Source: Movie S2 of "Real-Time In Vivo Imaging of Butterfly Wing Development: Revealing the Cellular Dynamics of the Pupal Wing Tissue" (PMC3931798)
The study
The authors expose the dorsal hindwing of living blue pansy butterfly pupae (Junonia orithya, wild-caught or reared from wild-caught females) by lifting the forewing within about 1 h of pupation, cover the surface with clear plastic wrap or a cover glass, and film the wing as it develops inside the pupa.

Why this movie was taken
It is the basic description of untreated wing tissue at the level of one wing compartment, CuA1, which carries a large eyespot in the adult. Single bright-field view from a Keyence digital microscope (150×) with polarized illumination; no dye or fluorescent marker, so colours are those of the tissue and the reflected light. Major tracheae associated with the wing veins run along the compartment. One image every 5 min; the paper gives 1 s of movie as 2.5 h, but this copy contains repeated frames, so time per frame is uncertain. No clock or scale bar is visible in the frames supplied.

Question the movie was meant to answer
What changes in appearance, structure and movement can be seen in a living wing compartment during pupal development, and when and where do they occur?

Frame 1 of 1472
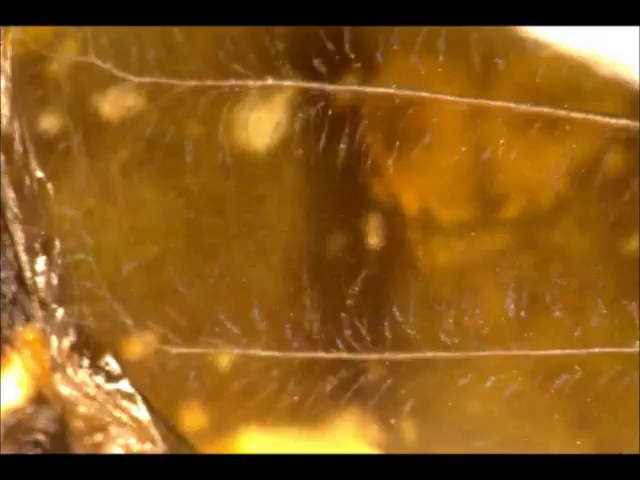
The dorsal hindwing of a living butterfly pupa is seen here at the stage of a thin, scaleless sac: two epithelial sheets, dorsal and ventral, enclosing a hemolymph-filled space. Two air-filled tracheae, which reflect light strongly, run along vein positions and border the CuA1 compartment. Fine tracheoles leave them at steep angles and reach into the compartment from both sides, probably supplying oxygen to the epithelium; few are visible along the midline. The tracheae diverge and thin toward the torn-looking, glistening tissue at one end, so that side is probably distal.

In butterflies generally, some epithelial cells become scale and socket precursors after pupation, and scales later grow out, harden and acquire pigment. Organizing cells at the eyespot centre help set scale colours around them. Hemolymph flow and slow wing contractions may accompany this work, and the film can test when and where such changes appear.

For now the wing is unpigmented and translucent, with no scale rows or eyespot evident. The broad dark band and amber areas therefore probably belong to tissue beneath the wing rather than to a colour pattern, and the blurred pale lumps are perhaps fat body. A single frame cannot show movement, and without labels individual epithelial cells cannot be resolved.

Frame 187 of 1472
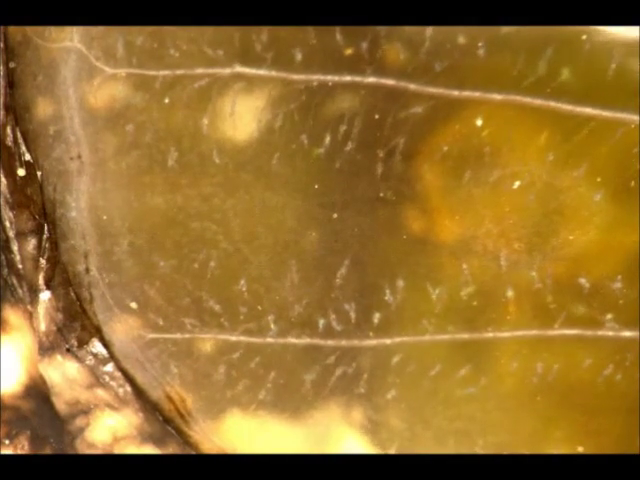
The wing epithelium is probably thickening and becoming cell-dense, because the whole CuA1 compartment grows hazier and scatters more light while still lacking pigment or scale rows. The tracheoles now appear as shorter, broken segments, perhaps because the cloudier tissue hides parts of them; retraction or bending is also possible.

The distal margin changes most clearly: a pale band emerges faintly by about frame 94 and strengthens steadily, following the wing's curve just where the tracheae end or bend. It may mark the bordering lacuna, the channel that in other butterflies outlines the adult wing, with tissue outside it later dying. No cell death is visible here.

The dark band shifts proximally early on, relative to the nearly unchanged tracheae, then fades, supporting its origin beneath the wing. A faint, hazy ring appears near the compartment's midline over the amber tissue; it could be an early sign of the eyespot, but underlying tissue could also produce it.

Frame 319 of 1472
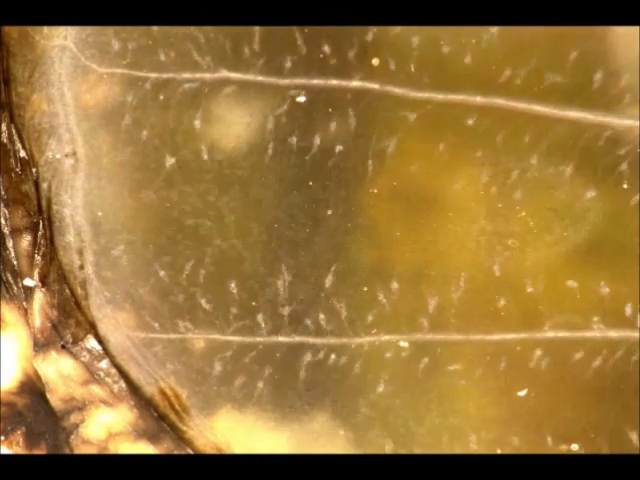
The wing keeps building tissue without making colour: CuA1 grows cloudier, and the amber mass and pale lump beneath it lose their sharp outlines. A thickening, denser epithelium would do this, although underlying organs sinking out of focus could contribute. No scale rows or pigment are evident.

The amber mass and the neighbouring dark zone move distally, gradually at first and faster later, and several times farther than the wing tracheae. This confirms that both lie below the wing, and the dark band had not simply faded as I suggested. The tracheae and tracheoles also slip slightly distally, more than the specks probably lying on the surface, so the wing tissue may be sliding or spreading beneath its covering.

Tracheole segments persist, and fine threads now link some of them, favouring continuous, partly hidden tubes over retraction. The marginal band becomes denser and more sharply lined, still consistent with a bordering lacuna. A very faint ring remains proximally, but it cannot yet be called an eyespot.

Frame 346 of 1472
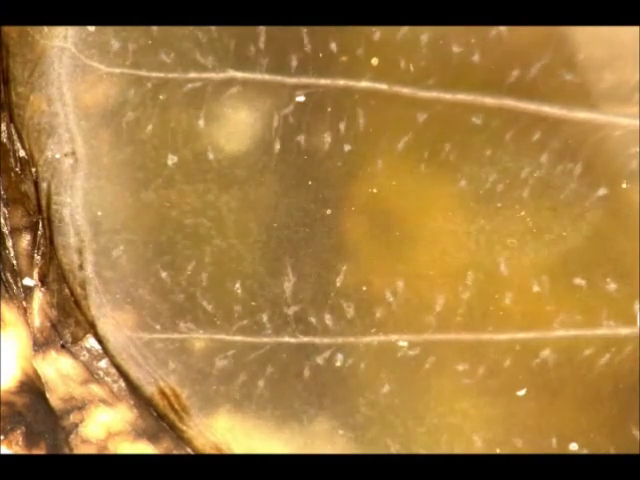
The wing sheet makes a clear, brief contraction-like pulse. Around frame 343 the proximal parts of both tracheae swing posteriorly, most toward the wing base, and by frame 346 they are back, while surface specks and the marginal band hold still. Slow, low-frequency wing contractions are known from twelve butterfly species in the pupal stage (PMC6237780), although a body movement or hemolymph pressure change could also pull the wing. Apart from this pulse, tracheoles that had slipped distally at frame 319 recover by 322 and then drift slightly toward the wing base, so the tissue deforms against a nearly fixed edge.

Beneath it, a pale sheet with a fairly straight oblique edge shows at the proximal side from about frame 322. It withdraws during the pulse and returns afterwards, so it moves with the wing. It may be the ventral epithelium of the hindwing: in the related J. almana, tissue beneath the dorsal epithelium, likely the ventral one, moves toward the margin at this stage (PMC6237780). Fat body is less likely. The amber mass advances more steadily, and the sudden warmer tint is not wing pigmentation.

The faint proximal arc stays roughly in place as the amber mass moves away, favouring a structure in the wing or its thin cuticle. No scale rows or pigment are evident.

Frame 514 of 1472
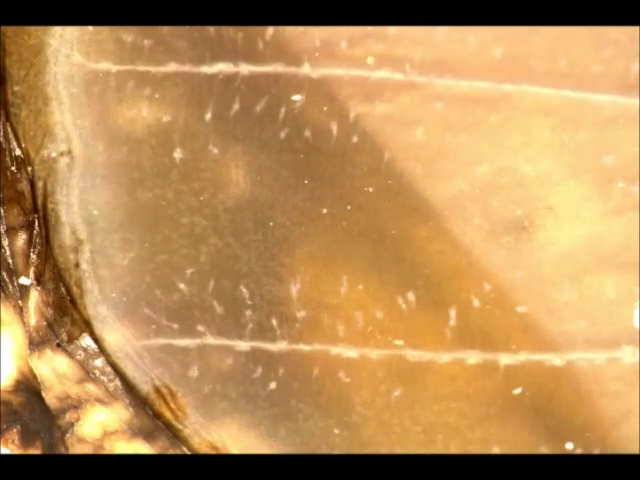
The wing now contracts repeatedly. About ten brief pulses occur, the strongest around frames 385, 394, 415, 427, 454, 469 and 484, mostly some 10 to 30 frames apart. In the stronger later ones the tracheae draw toward each other, narrowing proximal CuA1 by up to about a sixth, and tracheoles slip toward the wing base; each pulse is largely undone within about three frames. Surface specks and the marginal band stay still, so the sheet deforms against a fixed edge. Slow contractions of the whole wing are known from other butterfly pupae (PMC6237780), though this film cannot say whether epithelium, hemolymph pressure or the body supplies the force.

Between pulses the tracheae also come to rest farther apart proximally, by about a fifth over the interval, the posterior one shifting first, and they become knobbly with short side stubs.

Beneath them, the pale sheet withdraws in each pulse and afterwards advances farther distally, behind a sharp oblique edge that covers the amber mass but leaves the tracheae undisturbed. It is probably the ventral epithelium. Many tracheole segments become invisible, but some in the proximal compartment show again whenever the sheet withdraws, so masking explains at least these; others go while their patch is still dark, so fluid filling or renewal remains possible.

The proximal arc fades, but a small dark, mottled patch stays near the midline, perhaps the prospective eyespot centre or a cuticle mark. No scale pigment is evident.

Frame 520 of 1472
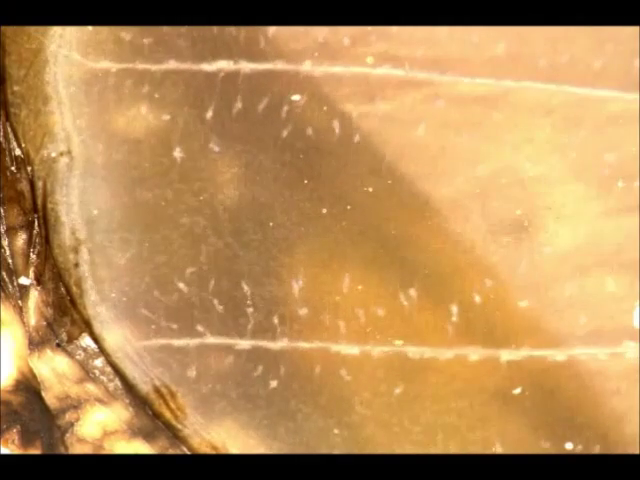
The wing makes another of its brief, reversible contraction-like pulses. Around frame 516 the two tracheae draw toward each other proximally, the anterior one moving farther, so proximal CuA1 narrows by about a tenth; distal tracheoles slip toward the wing base, while surface specks and the marginal band stay almost still. By frame 519 most of this is undone. It repeats the pattern of the earlier pulses, which favours a recurring wing contraction over a single body movement, although a rhythmic hemolymph pressure change acting on the wing would look the same.

The pale sheet beneath retreats proximally and returns with the pulse, as it did before, so the two layers are pulled together even though they otherwise move separately.

During the movement, more tracheole segments show in the proximal compartment, against the darker background uncovered by the retreating sheet, and several are lost again as it returns. Retraction therefore looks unlikely for these segments; tubes that remain but lose contrast fit better. Fine threads again join some segments to the anterior trachea. No scale rows or pigment appear.

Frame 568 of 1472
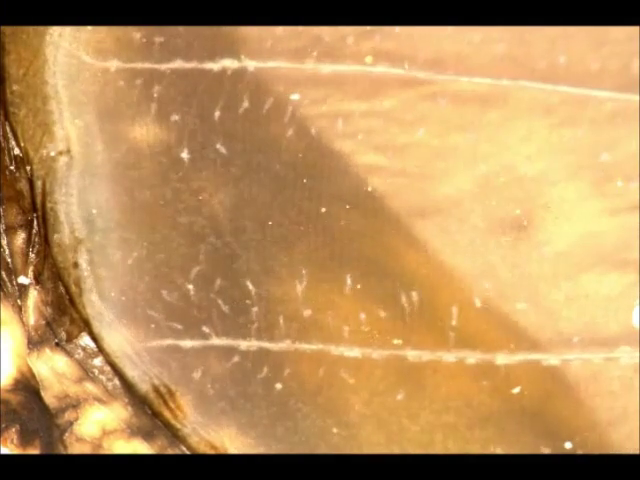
The distal part of the upper wing sheet draws gradually toward the wing base, so it probably shortens along its length. Distal tracheoles move proximally, mostly before about frame 553, the shift shrinks along the proximal posterior trachea, and surface specks and the marginal band hold still. Unlike the brief pulse around frame 516, this movement accumulates and is not reversed within the interval. The epithelium may be contracting or reshaping as it withdraws from a fixed edge, though pressure or a pull from the body could also do it. The posterior trachea bows slightly outward proximally.

Beside this trachea, several tracheoles now look longer and thinner, with threads reaching toward it, which favours persistent tubes over retraction. Beside the anterior trachea, tracheoles fade as the pale sheet passes beneath them, so lower contrast probably explains this loss, whatever caused the earlier ones. The sheet continues distally in steps, around frames 532 and 556, opposite to the upper layer, and retreats a little near 565; its edge sharpens. If it is the ventral epithelium, the two wing layers are moving in opposite directions. The dark midline patch does not follow it, so it still fits wing or cuticle. No scale rows or pigment appear.

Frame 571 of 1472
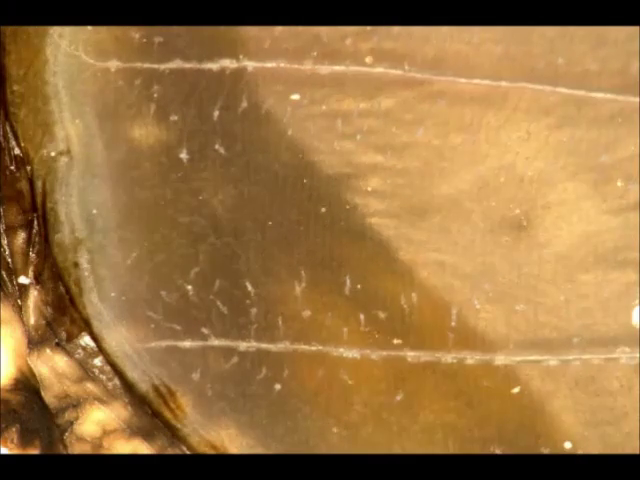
The upper wing sheet holds almost still while the pale sheet beneath it, probably the ventral epithelium, lies a clear step farther distally. Its oblique edge has advanced by about an eighth of the compartment's width, most toward the posterior trachea, yet tracheae, most tracheoles and the marginal band barely shift, so the two layers are moving independently. The step follows a small retreat of the edge near frame 565 and resembles its earlier stepwise advances. The light also drops suddenly over the pupal body as well as the wing, so filming may have been interrupted here, and the speed of this step cannot be trusted. Near the anterior trachea, a few more tracheoles lose contrast as the edge passes beneath, again fitting masking rather than retraction.

A darker strip now stands out proximally beside the posterior trachea. It may be the vein's hemolymph channel, seen against the paler background, or only a shadow. Faint fine lines across the compartment, perpendicular to the tracheae, could be early scale-cell rows. The dimmer light may merely reveal them, so I would not date their formation here. The midline patch stays put, and no wing pigment is evident.

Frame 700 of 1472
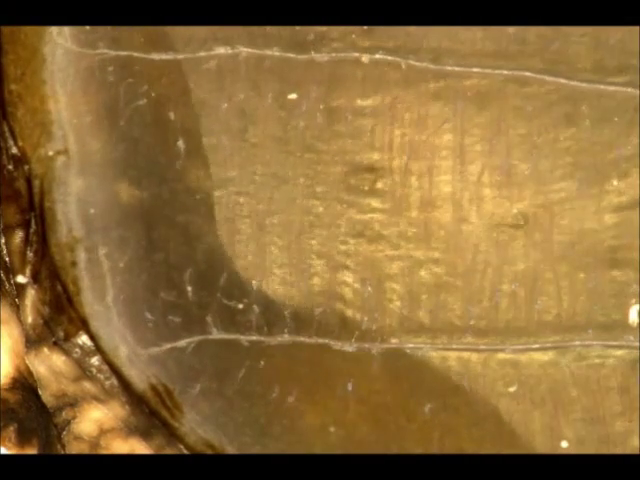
The wing epithelium now probably shows its scale-cell rows. Fine parallel lines perpendicular to the tracheae become distinct proximally by about frame 635 and then spread across CuA1. Coarser bright ripples later cross them, so folding of epithelium or cuticle may add to the texture. The paler background also helps reveal the lines, so their appearance does not date cell differentiation, and no scale pigment is evident.

Contraction pulses continue, clearest around frames 604, 619, 646, 673 and 697 and weaker by the end. Each pulls the pale lower sheet back, and afterwards its edge settles farther distally, until the sheet fills most of CuA1.

Between pulses, distal tracheoles first slip distally and posteriorly until about frame 622, then reverse, moving proximally and anteriorly while both tracheae shift anteriorly and the posterior one bows. From about frame 688 a thin bright thread, probably a tracheal branch like the one that ran along the margin early on, comes clear of the marginal band and moves proximally. The upper sheet may be withdrawing from its old edge, as in the peripheral adjustment known from other butterflies (PMC6237780).

The midline patch, and a ring-like mark distal to it from about frame 595, stay with the surface specks, so both probably belong to cuticle. That does not exclude the eyespot site, because J. orithya hindwing eyespot organisers lie beneath thick cuticle (PMC5240560).

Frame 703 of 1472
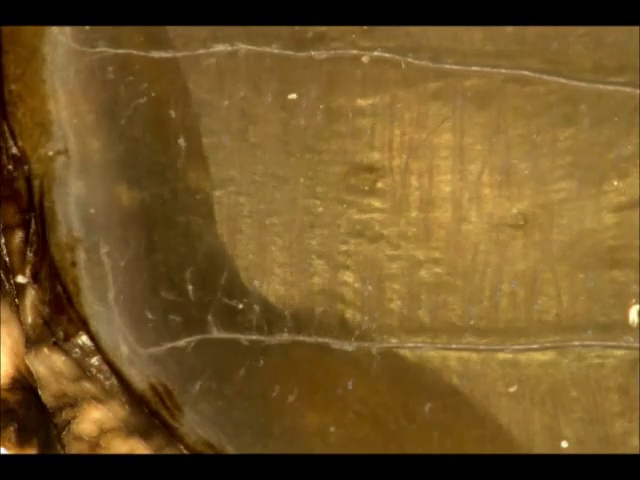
The wing sheet continues its small anterior shift, but unevenly. The anterior trachea edges farther from the compartment along its middle and distal stretch, while the posterior trachea, the surface specks and the marginal band barely move, so CuA1 may be widening slightly. The shift is small, and wing contraction, hemolymph pressure or a body movement could each produce it.

The fine lines perpendicular to the tracheae stay in register across the compartment, as expected of scale-cell rows fixed in the epithelium. The coarser ripples keep their positions but lose brightness, most clearly toward the distal side. Because the view dims generally, this probably reflects less light or a slight tilt of the surface rather than flattening of the tissue or the start of pigmentation.

The midline patch holds still. The pale mass keeps its edge within CuA1 but advances slightly distally beyond the posterior trachea, so it has not fully settled.

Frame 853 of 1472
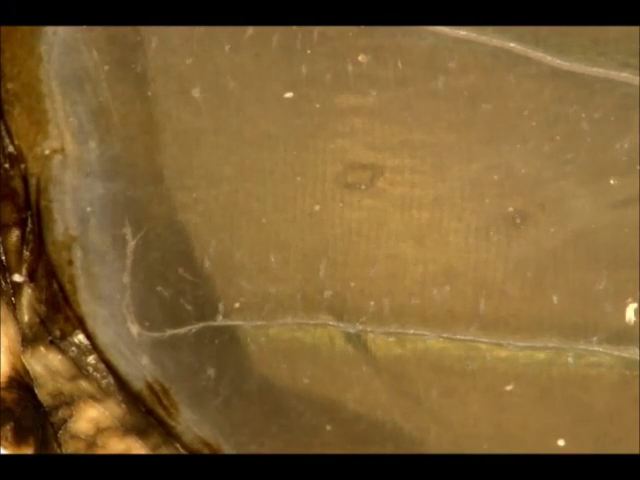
The wing sheet goes through a large, lasting reshaping, and CuA1 widens. The anterior trachea continues anteriorly, fairly steadily until about frame 800, until its distal half leaves view, so the tracheae end about a tenth farther apart in the middle of the compartment. Small contraction pulses ride on this, for example around frames 721, 754, 766, 778, 790, 823 and 835, about every 12 frames in the later part, and none is clear after about 840. Surface specks, the midline patch and the ring hold still, so both marks still suggest cuticle, which could nevertheless overlie the prospective eyespot.

As the compartment widens, the coarse ripples fade by about frame 803. Stretching across the compartment would flatten such folds, though the hazier tissue may also hide them. Fine, evenly spaced lines remain, supporting scale-cell rows; no scale pigment is evident.

The marginal thread forks, joins the posterior trachea's tip and moves proximally away from the marginal band, mostly by frame 772, while the pale zone at the margin broadens. Distal tracheoles move proximally with it. It is probably a tracheal branch carried inward as the upper epithelium withdraws from its old edge.

The pale lower sheet advances distally across the posterior trachea, so this vein does not shape its edge, favouring a position below the upper wing layer.

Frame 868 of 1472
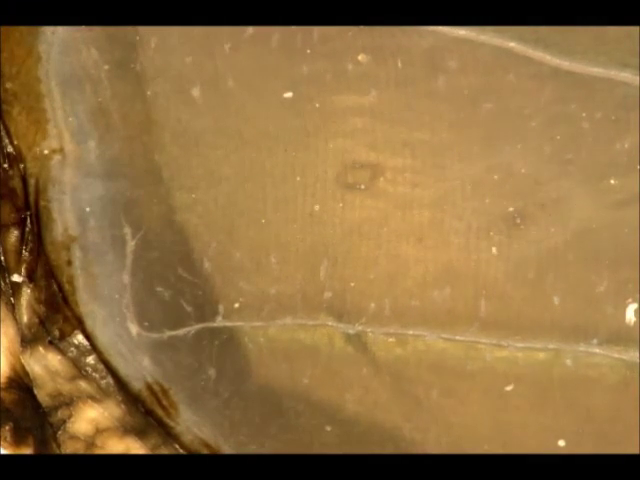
The wing holds its newly widened shape, and its contraction pulses have stopped. Both tracheae, the forked marginal branch and the tracheoles beside it stay almost exactly in place, with no recoil like the one after frame 516. The widening of CuA1 therefore looks more like a lasting reshaping than a brief contraction, although this interval is too short to rule out a slow return. In J. almana contractions likewise fade before the quieter, white stage of wing development (PMC6237780), so the wing may be nearing that stage.

Beneath the quiet upper sheet, the pale lower sheet, probably the ventral epithelium, still creeps distally, more behind the posterior trachea than within CuA1, so its advance does not need the pulses. The dark streaks near the proximal end and across the posterior trachea soften while that trachea stays put. They are probably shadows or folds below the upper layer.

The compartment looks paler, but the pupal body beyond the wing brightens by about as much, so lighting rather than epithelial thickening explains most of this. The fine scale-cell rows remain in register, the ring and midline patch do not change, and no scale pigment is evident.

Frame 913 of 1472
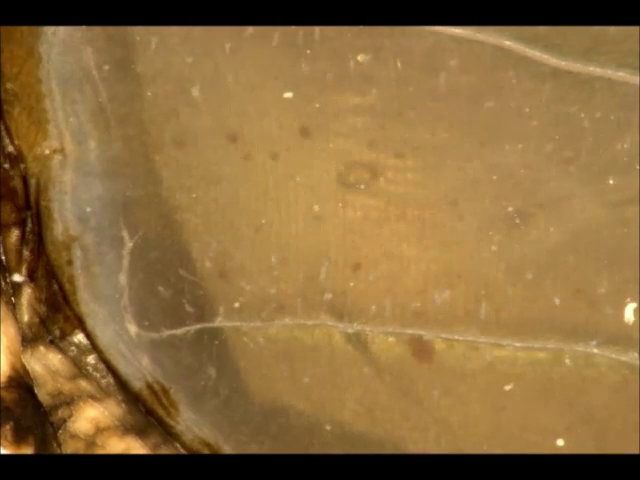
Discrete brown bodies collect in or beneath the wing, and they are probably aggregates in the hemolymph rather than the first scale pigment. A faint one shows by frame 875 in distal CuA1, several by about 883, and from about 891 they are distinct and scattered on both sides of the posterior trachea, the largest just behind it. One distal spot keeps its place, but others shift independently of the scale rows, including one in the compartment's middle that moves toward the posterior trachea by frame 913. Such independent movement does not fit pigment fixed in epithelial cells. Clumped hemocytes are one possibility: in wounded J. orithya wings, hemocytes travel far along the vein channels and form clusters (PMC11856899). Fragments of fat body or other loose material are another.

The upper wing sheet itself stays still: tracheae, marginal branch and ring hold position, so the widening of CuA1 looks increasingly lasting. The fine rows persist. The pale lower sheet's edge has almost stopped within CuA1 but keeps advancing behind the posterior trachea.

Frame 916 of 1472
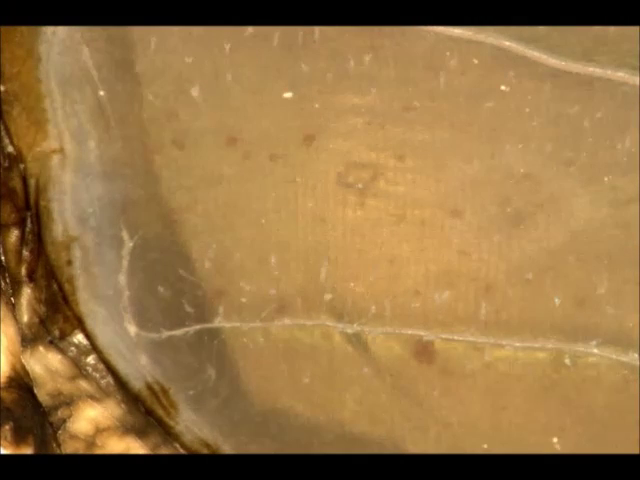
The wing epithelium itself barely moves, while the layer over it probably shifts. The tracheae, marginal branch and many white tracheole segments keep their places, but bright surface specks vanish, appear or move, including those over the midline patch, and the ring abruptly turns from rounded to angular. The light also jumps over wing and body alike, so filming may have paused and the cover may have been disturbed. Such a quick change fits fluid, film or cuticle settling better than growth, and makes it less likely that the ring is a mark in the epithelium.

The midline patch persists without its specks, as a softer, mottled dark area inside a faint pale surround. It may therefore lie deeper than the specks, in cuticle or epithelium, and remains a candidate for the prospective eyespot region, although clearer optics or underlying tissue could also produce the halo.

Several brown bodies shift slightly, one mid-compartment body is lost from view and another becomes clearer nearer the patch, while the large one behind the posterior trachea stays. They still look like loose material rather than scale pigment. The scale-cell rows show slightly more clearly, probably through better visibility.

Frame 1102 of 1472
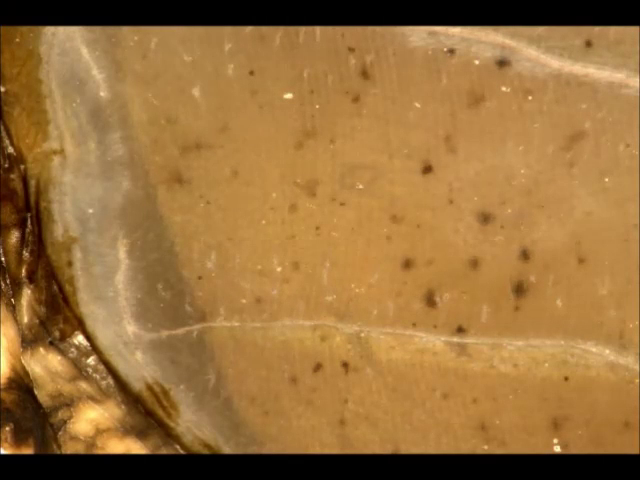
Dark foci now form and grow within or against the wing, perhaps through local melanization and not as a patterned scale colour. None is clear at frame 1040. By 1071 small dark points dot proximal CuA1, and by 1102 many have enlarged in place and new ones have joined them, including beyond both tracheae. They are rounded and scattered, following neither the scale rows nor a ring. In insects generally, hemocytes and phenoloxidase melanize damaged or infected sites, so the exposure itself could be a cause. Against this, a study of punctured J. orithya wings saw hemocytes cluster at the damage but did not observe them melanizing it (PMC11856899). Microbial growth, or pigment starting in isolated cells, is not excluded.

The older brown bodies behave differently. The large one behind the posterior trachea is gone by frame 947, but several others then keep their positions, so loose material may be settling or attaching to tissue.

The general browning by 1102 may be early tanning or a lighting change. White haze spreads beside the anterior trachea, and the marginal band turns more opaque. The midline patch fades, weakening its eyespot reading, while the pale lower sheet's edge moves a little farther distally.

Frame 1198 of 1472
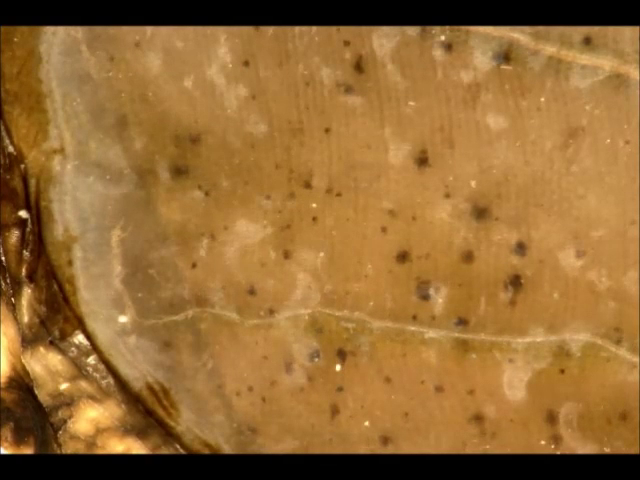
The wing now develops irregular pale patches among the dark foci, which looks more like local tissue disturbance than colour patterning. They appear beside the anterior trachea around frame 1150, then multiply and enlarge through CuA1 and behind the posterior trachea by frame 1198. Some abut dark foci, but many do not. Hemocyte clumps, fluid or air pockets under separating cuticle, degenerating tissue or microbial growth are all possible.

The dark foci darken in place, and new points appear distally. As the wing sheet slips slightly anteriorly and distally against a fixed margin, they travel with it, so they are probably attached to wing tissue rather than loose. Clustered melanization remains my best guess; no eyespot is evident.

From frame 1166 the posterior trachea buckles into waves distally, perhaps because the surrounding tissue shortens or slackens. Short tracheole segments fade, the marginal branch thins, and the dark strip inside the margin loses its sharp edge. The scale rows become more distinct, especially near the anterior trachea, consistent with maturing scales or simply better contrast.

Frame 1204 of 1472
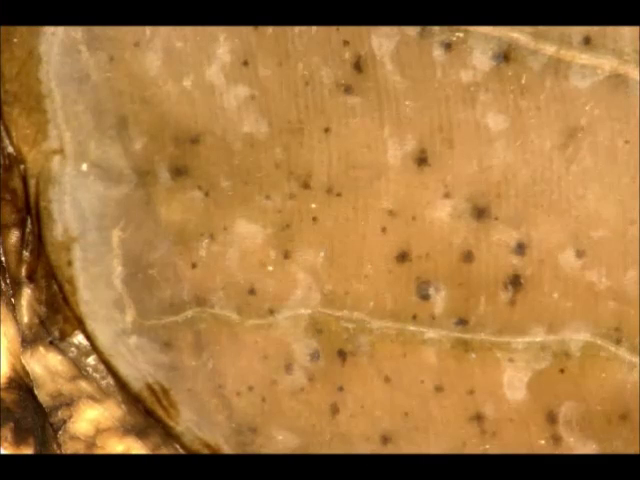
The wing sheet is at rest over this short interval: both tracheae, the waves in the posterior one, the marginal branch and the scale-cell rows all keep their positions. The posterior trachea's buckling is therefore neither relaxing nor advancing here, so it is not a brief contraction that quickly recovers. The dark foci also stay fixed, with no convincing growth, and still look attached to wing tissue. Pale patches among them look slightly brighter, but the whole view brightens too, so I would not call this further tissue change.

Only some bright, rounded bodies move. Those beside the posterior trachea's tip and behind that trachea are gone by frame 1200, and one lies on the marginal band by frame 1203. They are not part of the epithelium; small mites or shifting droplets on or near the surface are possible. Mites would fit contamination of the exposed tissue, but would not by themselves explain the foci. No eyespot or patterned scale pigment is evident.

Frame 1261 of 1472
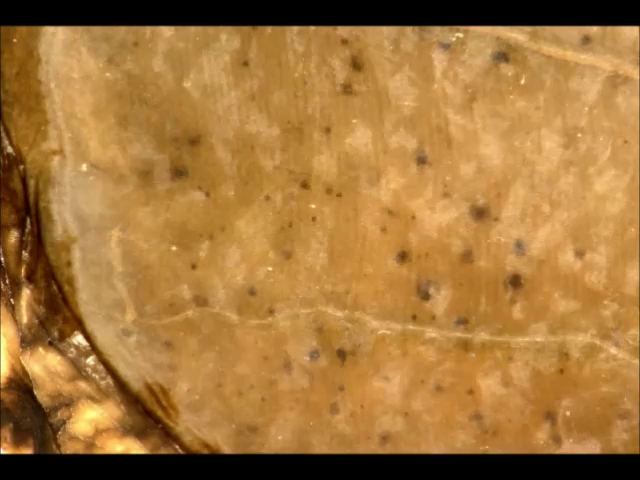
The wing tissue becomes mottled almost everywhere, and this now looks like a change of the whole layer rather than damage around the dark foci. Pale patches multiply in proximal CuA1 by about frame 1233, then spread and merge until they interrupt the fine scale-cell rows. One sharp-edged patch behind the posterior trachea breaks up as the mottling spreads, so the patches are not fixed structures. Uneven scale maturation, separating cuticle, or degenerating tissue could each produce this.

The dark foci stay in place, but several soften or pale, especially behind the posterior trachea. A cloudier layer above them would explain this better than pigment loss, placing at least some within or below the scattering tissue.

Near the margin, the grey strip inside the band narrows steadily and is nearly gone by frame 1261, replaced by yellowish tissue reaching toward the edge. This strip was the zone still uncovered by the advancing lower sheet, so the two epithelia may now overlap almost to the margin, as they come to do in other butterflies (PMC6237780); cloudier tissue above could also mask it. The tracheae hardly move, so buckling has stalled. The general yellowing follows no eyespot pattern and cannot yet be called scale pigmentation.

